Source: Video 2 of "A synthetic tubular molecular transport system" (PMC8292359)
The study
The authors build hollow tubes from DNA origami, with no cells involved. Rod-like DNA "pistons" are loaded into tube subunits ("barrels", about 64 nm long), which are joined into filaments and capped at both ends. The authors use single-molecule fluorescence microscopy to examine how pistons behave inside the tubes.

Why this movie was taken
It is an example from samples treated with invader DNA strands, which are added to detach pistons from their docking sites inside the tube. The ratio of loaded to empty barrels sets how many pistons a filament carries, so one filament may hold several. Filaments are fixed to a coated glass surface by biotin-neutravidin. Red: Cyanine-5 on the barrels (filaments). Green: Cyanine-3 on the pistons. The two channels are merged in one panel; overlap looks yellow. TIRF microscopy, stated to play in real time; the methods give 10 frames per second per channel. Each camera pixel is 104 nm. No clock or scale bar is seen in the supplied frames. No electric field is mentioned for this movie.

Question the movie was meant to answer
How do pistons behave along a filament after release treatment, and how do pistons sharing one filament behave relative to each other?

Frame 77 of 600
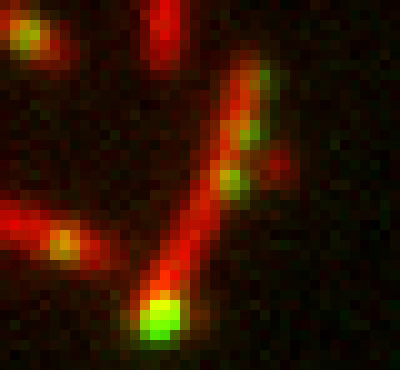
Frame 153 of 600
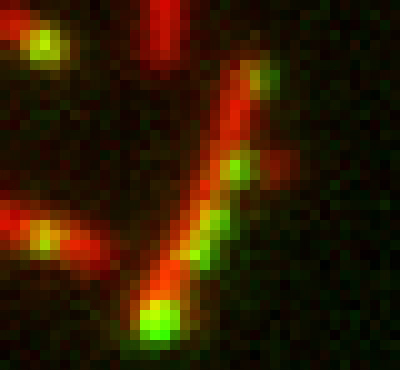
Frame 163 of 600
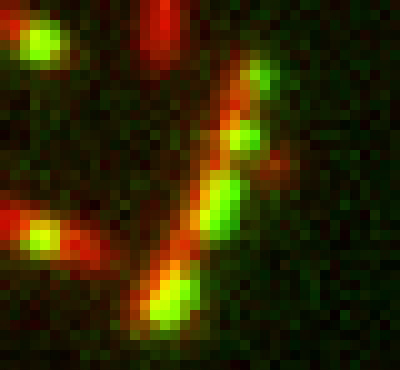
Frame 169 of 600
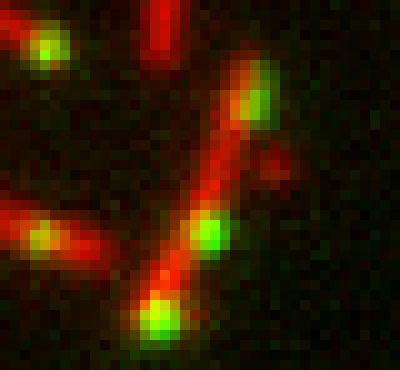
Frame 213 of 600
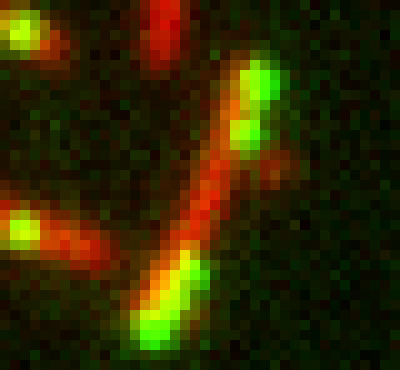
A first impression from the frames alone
One mid-bore place is revisited by single pistons throughout the movie. A resolved piston appears at nearly the same place, to about one pixel by eye, in frames 69, 77, 206, 225, 240, 274, 291, 301, 445, 455, 462, 487, 513, 530 and 535. The notes place this site from frame 225 on, but it is already in use at frame 69. Visitors include pistons from the upper group and probably a former lower one (445-462). Neighbours and spacing differ between visits, so hemming by neighbours alone is a weak explanation. A fixed trap in the wall fits better: a docking strand that rebinds pistons, a rough barrel junction or a bend. Frames 564-581, where a piston lingers lower down, show that this is not the only place used.

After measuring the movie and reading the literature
DNA pistons repeatedly pause at fixed tube sites
In one DNA tube, sliding DNA rods paused nine times at nearly the same place, most simply because the tube has sticky spots, as the authors already report for other tubes, though chance pausing of two or three rods is not excluded by this movie alone.

Two things limit this result. The tests that would name a cause (blocking docking strands, varying the invader, imaging a defect) cannot be run on a movie. And a count-matched simulation without fixed sites still reproduces the clustering in 4-23% of runs.

The observation itself holds. The pistons are short DNA rods in a tube only slightly wider than they are. In 14 of the 15 listed frames a spot lies within about one pixel, 13.35-14.30 px along the tube. These frames are samples of about eight dwells. Over all 600 frames, 9 of 34 mid-bore plateaus sit at 13.80 px with SD 24 nm. Drift, repeated frames and pixel locking do not explain it.

The place is not the only one: plateaus also gather near 18.65 and 21.9 px. Nor is it used evenly: none of its plateaus falls between frames 303 and 442, and thirds of the movie agree only weakly.

Neighbours alone do not set the position, since in several dwells nothing lies between the visitor and the distant lower cluster. Chance is harder to dismiss. With seven particles, site-free simulations rarely concentrate pauses this much (at most 3.3%), but they make too many pauses. With two or three movers and matched counts, 4-23% reach both statistics; with fixed random traps 31 of 63 do. The movie therefore favours traps moderately. Two of three other zoomed movies, 3 and 4, show repeated stops and the fast piston of Movie 5 shows little, though without a matched null.

Who visits is inferred. Light above the visitor was 1.1-1.3 visitor units in five of the six dwells scored between frames 68 and 302 and 2.3-2.5 in three dwells at 443-498. The exception, 132-140 (0.3), lies at 15.13 px. Later values scatter (509-515: 1.2, with a double-bright visitor; 527-538: 3.4). If pistons cannot pass, at least two used the stop. Saturated end clusters make this approximate.

No cause is visible: the tube shows no kink there and the neighbouring red blob is nearest another position. Docking rebinding, a poor joint and a damaged barrel remain untested.

The source paper already reports the main point: pistons stuck repeatedly at conserved sites, attributed to localised roadblocks and permanent track features, with traces and energy minima in Fig. 4 and Supplementary Figs. 25-26, 64-nm periodicity in Fig. 5 and defect types in Supplementary Fig. 14. What is left is the possible sharing of one stop by different pistons, a small point. Interest is low.

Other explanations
1. Chance clustering of pauses in a uniform 64-nm track with few movers: about 15%. Count-matched runs reach both statistics in 4-23%. The seven-particle version fails (at most 3.3%), but how many pistons were mobile in mid-bore is uncertain.

2. Neighbours setting the position: under 5% as sole cause. In the dwells at 68-85 and 237-302 nothing lies between the visitor and the lower cluster, yet the position is the same. Exclusion between particles is included in every simulation.

3. Imaging artefact: very unlikely. Drift at most about 0.12 px, no pixel locking, frames distinct. Green gain varies between frames, without moving peaks.

4. Visible bend or branch: no kink in the red centreline at s 14; the red blob beside the tube is nearest s about 11. Defects below resolution remain possible.

5. Residual docking strand or recess: untested. Invader was present at 1 uM and recesses recur every 64 nm, so a normal recess would not single out this place.

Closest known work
PMC8292359 (opened; the source) is the nearest: repeated sticking at conserved sites attributed to the track. It tracks individual pistons; left as new is only the suggestion that different pistons in one tube share a site.
PMC8429550 (opened): commentary on it, no trap data.
PMC4980458 (opened by passages): origami rings on axles; adsorption prevented observing thermal motion.
PMC11941187, PMC7513090, PMC10911629 (titles/openings only): theory of rods in narrowing channels, single-file motion, quenched disorder.

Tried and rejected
Straight axis: residuals near 0.9 px, replaced by a curved axis with 2D fits. 1D peak histogram: pixel locking. Apparent red dip at s 11-12: baseline effect of the neighbouring blob, absent from the plain red profile. A trap unique to mid-bore: rejected. The seven-particle null as decisive: withdrawn after the count-matched null. Exact piston counts: not attempted, end clusters saturate.

